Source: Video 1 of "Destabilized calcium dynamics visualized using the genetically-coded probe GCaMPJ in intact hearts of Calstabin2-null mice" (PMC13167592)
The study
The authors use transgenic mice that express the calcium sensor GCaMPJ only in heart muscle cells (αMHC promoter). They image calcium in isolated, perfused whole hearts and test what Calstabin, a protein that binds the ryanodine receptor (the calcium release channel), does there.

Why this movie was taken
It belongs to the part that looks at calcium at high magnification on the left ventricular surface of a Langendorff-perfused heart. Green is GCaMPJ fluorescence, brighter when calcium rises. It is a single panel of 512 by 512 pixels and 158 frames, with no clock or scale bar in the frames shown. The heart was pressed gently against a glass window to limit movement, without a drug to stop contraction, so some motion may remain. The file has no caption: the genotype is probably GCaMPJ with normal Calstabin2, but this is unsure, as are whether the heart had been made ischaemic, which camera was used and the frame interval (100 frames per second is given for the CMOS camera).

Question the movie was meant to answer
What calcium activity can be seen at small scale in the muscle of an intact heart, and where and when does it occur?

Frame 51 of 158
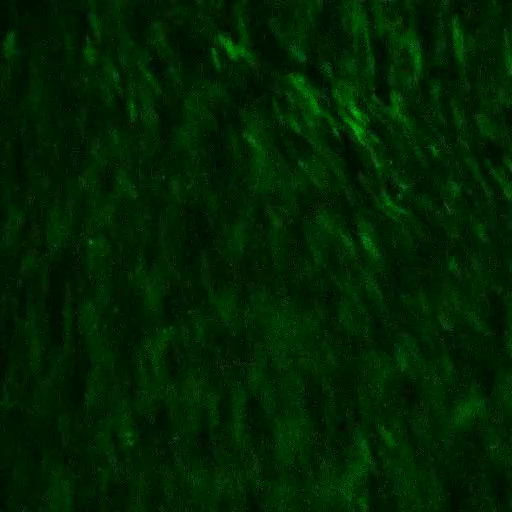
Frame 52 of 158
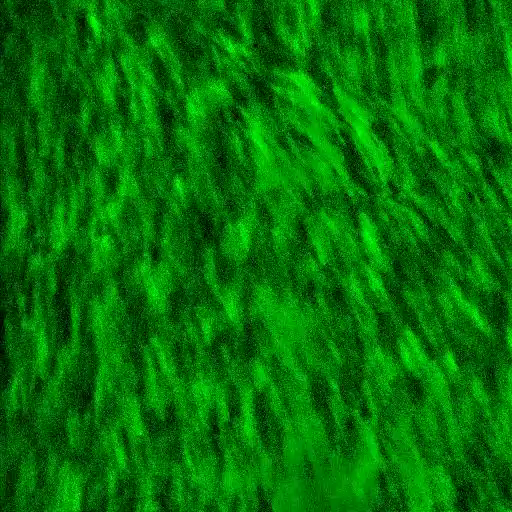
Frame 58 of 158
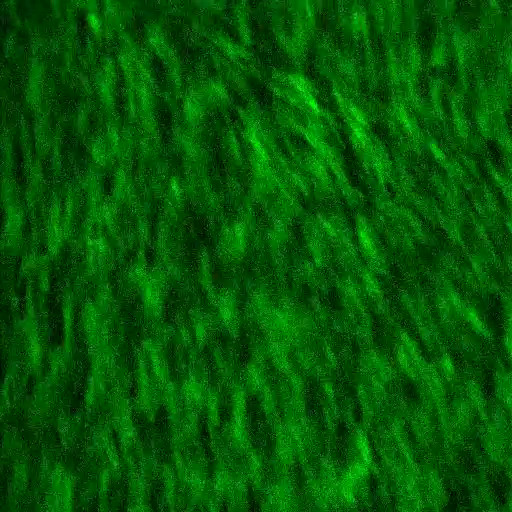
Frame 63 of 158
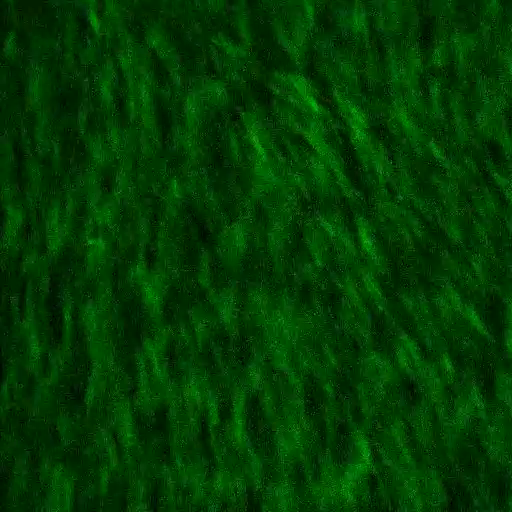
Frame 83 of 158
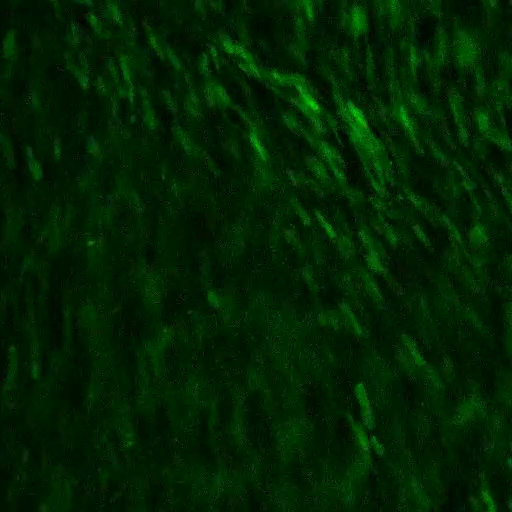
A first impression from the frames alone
Local release is most widespread after the closely coupled second beat. Seen: at nearly the same delay after the upstroke, the extent of local release differs. At frame 51 (28 frames after beat 1) only the upper group and a few cells nearby are active. At frame 81 (29 after beat 2) zones fill the upper right, the upper edge and part of the left and lower right. Frame 130 (29 after beat 3) lies between. The onset delay is similar after all three beats, so the beat-dependent part seems to be how many cells are recruited, not when the first one fires. Beat 2 followed beat 1 by only 29 frames. Established: closely spaced beats can raise calcium load in cells and stores. Inference: the short interval may have loaded more cells to threshold, while release during the 49-frame pause may have drained some before beat 3. The interval before beat 1 is unknown, and there are only three cases.

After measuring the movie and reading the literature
Local calcium release comes earlier after early beat
In one beating mouse heart, patchy calcium release between beats came several frames earlier, and so reached about twice as many spots by the same delay, after the one beat that followed closely on another; one such beat cannot tell us why.

Two things cannot be tested here: whether the interval between beats is the cause, and whether calcium load is the mechanism. The movie has one beat known to follow closely on another, and neither of the paper's other movies has beats over the whole field. What follows is about one sheet in one heart.

Between beats, single cells on this heart's surface light up on their own. The first reader saw more of this after the second beat, which came 29 frames after the first. That holds. One of the frames compared already contains the start of the next beat, so I used delay 27 and removed each pixel's falling background. Active area was 3.7, 7.7 and 4.5% after beats 1, 2 and 3, in the same order at three thresholds and without any background model. By delay 26, 25, 59 and 31 of 338 cell-sized regions had fired. Moving beat 2 by two frames does not remove the difference in area. The strongest events alone hardly show it: 8, 13 and 10 regions.

The reader thought that the number of cells changed and the timing did not. Timing does change. Of 136 regions firing after both beats 2 and 3, 92 fired earlier after beat 2 and 41 later, with a median of three frames. The whole recruitment curve after beat 3 looks like that after beat 2 moved about six frames later, a better fit than the same curve scaled down. At stricter thresholds the per-region shift weakens, and its median interval then includes zero.

Why is open. Closely spaced beats may bring stores or release channels to threshold sooner; equal beat peaks give no sign of extra load but could hide it. Or beat 2 cut off a pause in which cells would have released, leaving them better recovered. Regions silent in that pause shifted earlier in 80 of 115 cases, against 12 of 21 that had fired, but this difference is not significant at that threshold. A related test worked for the first pause and failed for the later one. Chance also remains.

The source paper cites the movie only for localized transients and spark-like events; no figure viewed plots release against delay or interval. That refilling and channel recovery time such release after a beat is already argued for muscle strips (PMC6062622). A rat heart paper on store load and timing could not be opened. This is best taken as a fresh example of known behaviour; repeated short and long pacing intervals, with a caffeine pulse, would decide.

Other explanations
(a) Own-cell history (about 25%): beat 2 cut off the pause, so most cells had not released just before it and were better recovered. For: regions silent after beat 1 were earlier in 80 and later in 33 of 115; those that had fired were earlier in 12 and later in 8 of 21 at threshold 8, and 2 and 6 of 8 at threshold 12. Regions active late in the first pause rose from 5.6 to 24.0% firing between beats 1 and 2, others from 9.4 to 10.1% (interaction 0.178 [0.044,0.308]). Against: the fired-versus-silent difference is not significant at threshold 8 (p=0.26; p=0.006 at 12 with n=8); the pause interaction includes zero at 12; the same test for the pause before beat 3 is null (-0.002 [-0.098,0.103]); cells that had just released showed no smaller next transient. Undecided.
(b) Beat-to-beat chance (about 20%): one short interval, so it cannot be excluded. A steady drift would not give 1<2>3.
(c) Contamination by the next beat, motion, codec or one-to-two-frame misalignment (<5%): frame 51 is contaminated, but the effect remains at earlier delays, in template-free contrast, with shifts under 0.2 px and after moving beat 2 by two frames.
(d) Faster background decay exposing cells (<5%): fitted background after beat 2 is slightly higher than after beat 3 late in decay (0.127 vs 0.118 at delay 27).

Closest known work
Nearest opened: PMC6062622 (passages). Rat trabeculae with caffeine and isoproterenol; wave latency after a stimulated beat, cell by cell; it argues that the previous beat aligns cells and that store refilling and ryanodine-receptor restitution set wave timing. Same: latency of diastolic release after a beat in tissue. Different: stimulated at 1 Hz under drugs; the passages read show no single short-coupled beat. What is left as new is only the example: cell-resolved release in an intact mouse heart, apparently without those drugs, running earlier after one short-coupled beat. Nearest unopened: PMC2967435 (Wasserstrom 2010, intact rat heart; not in the open collection), whose title ties timing variability of spontaneous release to the time course of store load and may already cover this. Brunello 2013 (not opened, cited in PMC6062622 and PMC4290493): receptor refractoriness and synchronised release. PMC8269190 (opened, passages): shorter wave latency after pacing stops in CPVT slices; genotype and noradrenaline vary, not interval. PMC4290493 (opened, passages): cell-level transients in mouse hearts at steady 4 Hz. PMC8409902: opened with a keyword search, no match.

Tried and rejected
Frame 51 as comparison frame: dropped for rise of the next beat. 'Number only, onset unchanged': rejected, as a shift fits better than a scale for beat 3 at all three thresholds. An apparent later firing after beat 2 than beat 1 in 8-px blocks (median +4, n=129): produced at least partly by the short first window, which admits only early beat-1 firers; limited to delay 26 in both, 12 regions give -1, too few to show a shift between beats 1 and 2 region by region. Smaller beat transient in cells that had just released: not seen; log ratios +0.009 vs +0.004 (n=69) and +0.016 vs -0.004 (n=7) were of the opposite sign. Larger local release after beat 2: 20.4 vs 17.2 at threshold 8 (n=22) but 20.5 vs 20.9 at 12 (n=9), so no claim. Relative threshold of 50% above baseline: effect close to absent.

